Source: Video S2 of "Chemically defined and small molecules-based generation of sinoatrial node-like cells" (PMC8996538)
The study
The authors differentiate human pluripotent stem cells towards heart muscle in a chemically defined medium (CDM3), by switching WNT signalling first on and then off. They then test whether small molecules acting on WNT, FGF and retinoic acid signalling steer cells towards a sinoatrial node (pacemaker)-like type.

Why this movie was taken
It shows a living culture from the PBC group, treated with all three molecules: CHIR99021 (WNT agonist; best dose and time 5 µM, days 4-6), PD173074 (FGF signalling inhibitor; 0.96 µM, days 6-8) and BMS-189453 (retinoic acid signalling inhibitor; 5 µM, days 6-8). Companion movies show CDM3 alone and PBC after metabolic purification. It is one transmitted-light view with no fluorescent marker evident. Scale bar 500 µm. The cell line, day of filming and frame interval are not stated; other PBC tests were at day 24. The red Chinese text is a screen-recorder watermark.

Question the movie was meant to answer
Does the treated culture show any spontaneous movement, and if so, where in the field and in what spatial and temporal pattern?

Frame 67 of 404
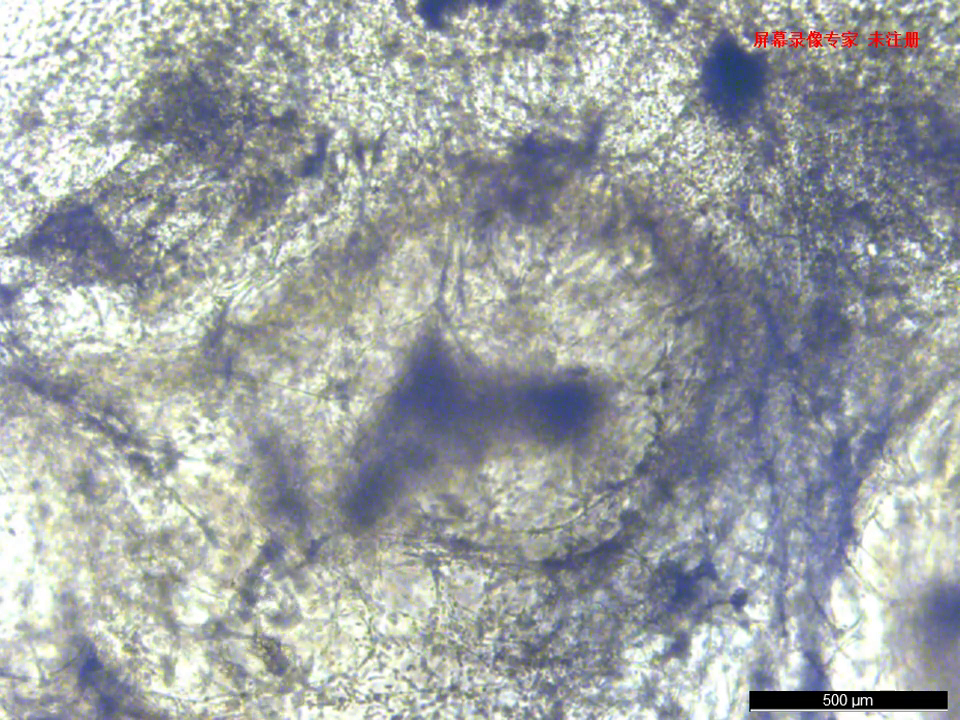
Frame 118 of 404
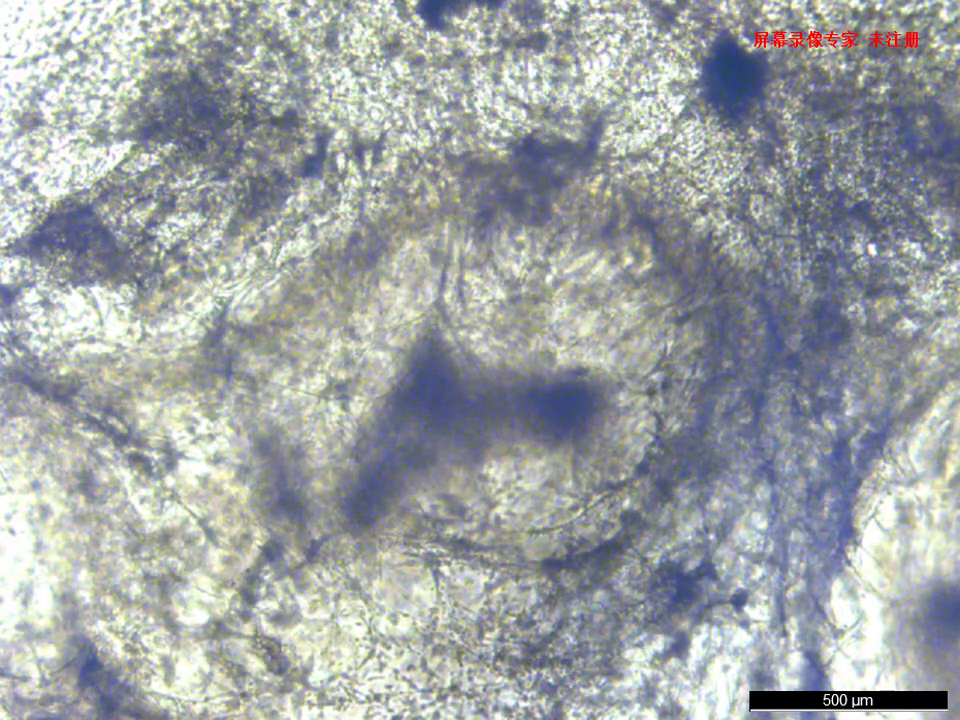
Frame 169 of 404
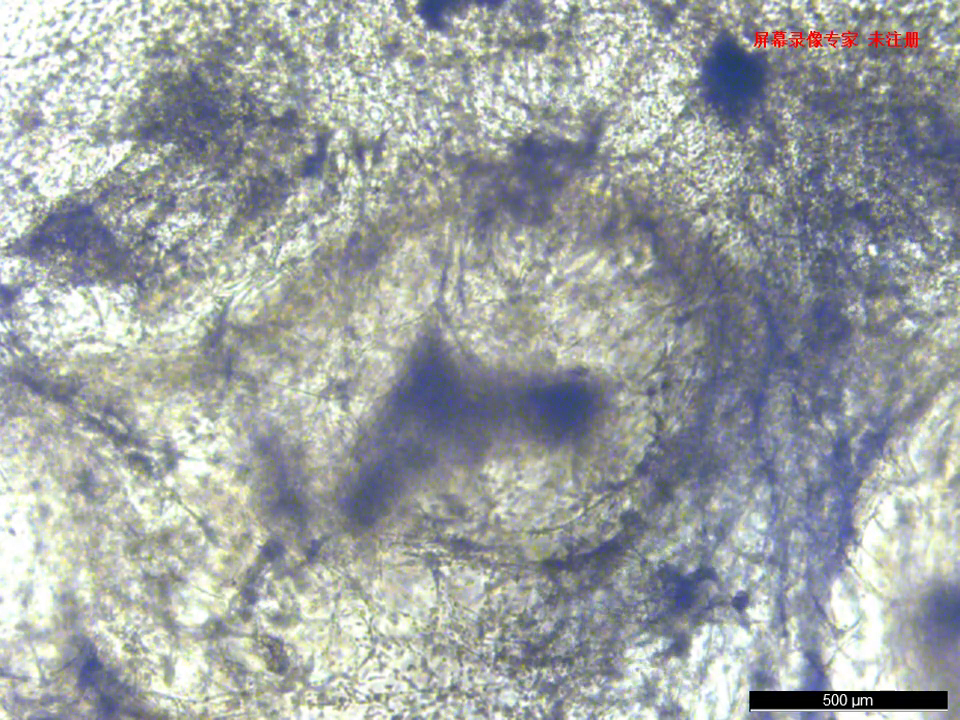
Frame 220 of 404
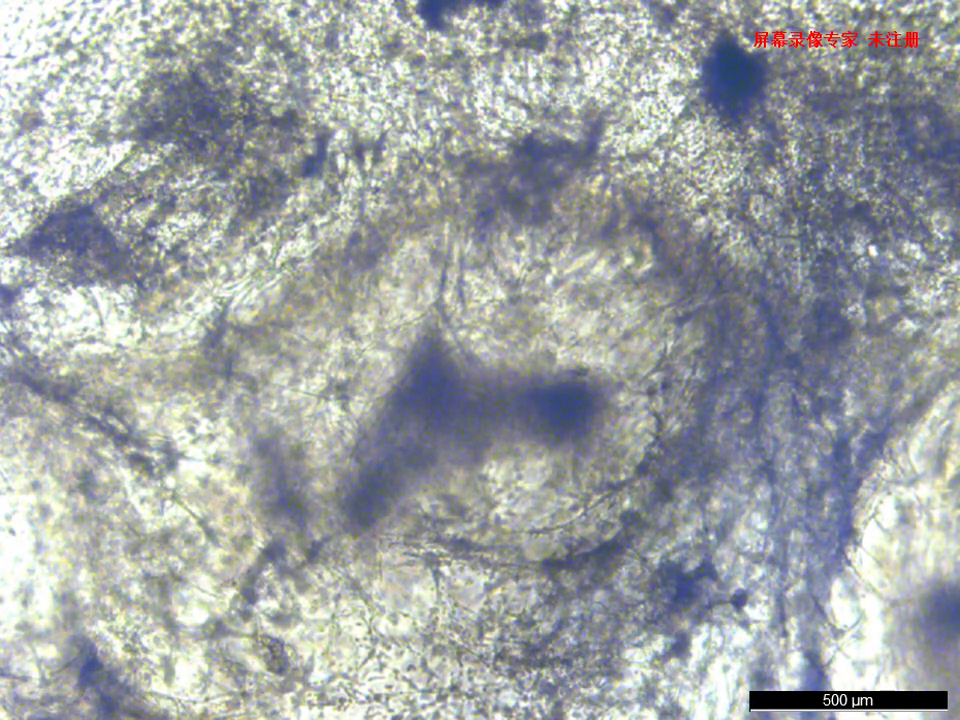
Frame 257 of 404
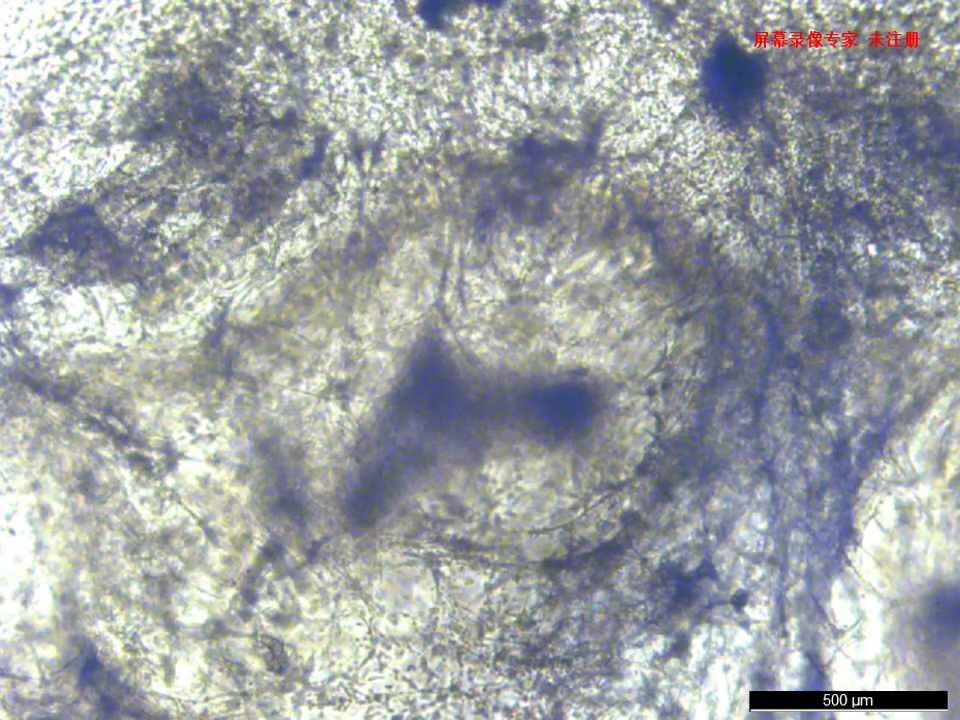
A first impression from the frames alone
The strand field is probably not independent: its long pauses end just after a band beat. This revises my summary, which said the band runs free of the field. The beat times in the notes show that each long field pause (about 13-16 frames) from frame 121 on ends 1-2 frames after a band beat: 121 after 120, 162 after 161, 203 after 201, 223 after 222, 273 after 272, 294 after 293, 335 after 333, 356 after 354 and 376 after 375. That is nine of nine, although the band cycle offers about ten possible phases. The earlier restarts at 59 and 78 fall within a frame of the band beats at 59 and 79. All 24 first or lone field beats from 48 on fall between 1 frame before and 4 frames after their own band beat, and the 11 band beats without one are always single skips. The band stays at about 10 frames throughout, so any drive probably runs from band to field, electrically or by stretch. Strands stay still during skipped band beats such as 365, which argues against simple passive tugging. I found the pattern by comparing beat lists after the fact, with about 1 frame of timing error.

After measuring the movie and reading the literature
One beating patch restarts after its neighbour's beat
In one dish of human stem-cell-derived heart cells, a centre patch that beats in irregular bursts ended all nine of its later long pauses (but not all three earlier ones) just after a beat of the steady patch on its right, which suggests, without proving, that pulses sometimes cross from one patch to the other.

First the limits. Nothing in this movie can prove coupling: no pacing, cut or voltage map exists, and the strictest null I could build did not reject independence (p=0.057 and 0.11). The timing itself is real.

The treated culture splits into at least six patches with different rhythms. A "band" at the right contracts every 10.2 frames. A central "field" with hanging strands fires in doublets and longer runs, separated by long pauses. Re-detected automatically from separate regions, 9 of 9 long pauses ending after frame 100 stop 1.2-2.1 frames after a band beat; over the whole movie it is 10 of 12 within 1.0-2.1 frames, and the two exceptions begin before the band. Late restarts lie 2, 4 or 5 band cycles apart. Three lower patches are not locked to the band.

Random pauses reproduced this in 0 of 50,000 trials, and a free-running burster with arbitrary pauses in 0.025%. But the field's own history nearly predicts its late pauses: about 15.4 frames after doublets, about 12.7 after six-beat runs. A burster whose natural cycles happened to be about two and four band periods could look the same.

I still favour an influence from band to field (about 70%), simplest as intermittent capture (about 50%). From frame 48, all 13 band beats arriving at least 6 frames after the last field beat were followed by one. Of 18 arriving 1-4.4 frames after, half were, so recovery time alone does not explain the skips. The delay lengthens before the drop in 3 of 5 late multi-beat runs, so the Wenckebach label is only a possibility. The band is not reset by the field, which favours the proposed direction. Restarts do not visibly enter from the band side. The field is still at 8 of 8 clear skipped band beats, which excludes passive tugging but not stretch-triggered firing.

A second relation was missed by the reader. When a left patch beats just after the field's first beat, the field beats again (23 of 23); otherwise it does not (0 of 4). This post hoc link suggests an echo, but the second beat keeps a fixed delay and no reversed wave is resolved.

Neither companion movie shows dropped beats: purified PBC has two patches locked one-to-one, CDM3 is synchronous. The paper says only "multi-point pacing"; none of its figures or supplements that I saw plots beat timing. Capture between joined heart cells is known. This is one measured, unreported case of a known kind.

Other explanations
1. Autonomous field burster whose natural cycles happen to be about 2 and 4 band periods, with no coupling: about 20%. For: history-matched nulls p=0.057 and 0.11, two pre-band restarts, near-constant in-run intervals. Against: with burst-type pauses left free, the match arises in 0.025% of trials; long runs precede the shorter pauses, opposite to simple fatigue (though early pauses of 12.0-14.0 after one to three beats do not follow this).
2. Weakly pulse-coupled oscillators (phase-locked burster, no one-to-one capture): about 15%, counted within the 70% for coupling. Fits the early loose and later tight phases.
3. Stretch-mediated drive: about 7%, overlapping with the above. Mechanical bursting is described (PMC5797104), but there the bursts beat at the probe rate; here runs go at about twice the band rate. The field shows no displacement at 8 of 8 clear unanswered beats, yet sub-resolution strain is not excluded.
4. Passive tugging of the field by the band: <1% (same 8 of 8).
5. Common hidden driver: about 5%. Nothing in view supports it; lower regions are unlocked.
6. Frame or compression artefact: about 2%. No duplicate frames, spatially bounded motion, unlocked control regions.

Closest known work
Nearest opened: PMC517946 (in part), rat heart cells joined through microchannels; one cell stops and then follows the other, and it cites a rapidly beating group pacing a neighbouring sheet. Same: one beating unit captured by another. Left as new: a measured partial pattern (late restarts on the neighbour's beat, skipped beats, doublets tied to a third patch) in a small-molecule sinoatrial-like human culture.
- PMC5797104 (opened in part): mechanically driven cells alternate between entrained and own rhythm, in bursts. Differs: external probe, beats at probe rate.
- PMC9583221 (opened in part): sinoatrial-like hiPSC tissue paces joined atrial-like tissue. Differs: engineered, consistent pacing; no block in passages read.
- PMC9541716 (opened in part): shifting pacing sites in murine cultures. Differs: focus shifts, not block between patches.
- PMC10915086, PMC5339708 (opened in part): stem-cell pacemaker and cardiomyocyte arrays; no match in passages read.
- PMC11604727, PMC4722014 (abstract only): clinical group beating and exit block.
- PMC5684290, PMC8178324 (abstract only): which rhythm sets the pace in coupled cells.
From memory, untested: bursting and variable block in chick and rat heart-cell monolayers.

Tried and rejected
- History-matched nulls: p=0.057 and 0.11, so coupling is not proven.
- Time since last field beat as predictor of block: 9 captured, 9 not at 1-4.4 frames.
- Growing delay before every drop: only 3 of 5 late multi-beat runs.
- Restarts entering the field from the band side: not seen.
- Reversed wave on second field beats: not seen.
- Left-beat delay setting the second beat's time: rho -0.17, p=0.43, n=23.
- Field resetting the band: no shortening; weak positive correlation 0.32 with field age, n=38.
- One shared clock: three lower regions unlocked.
- Same pattern in S1 or S3: absent.
- Rates in Hz: frame interval not given.

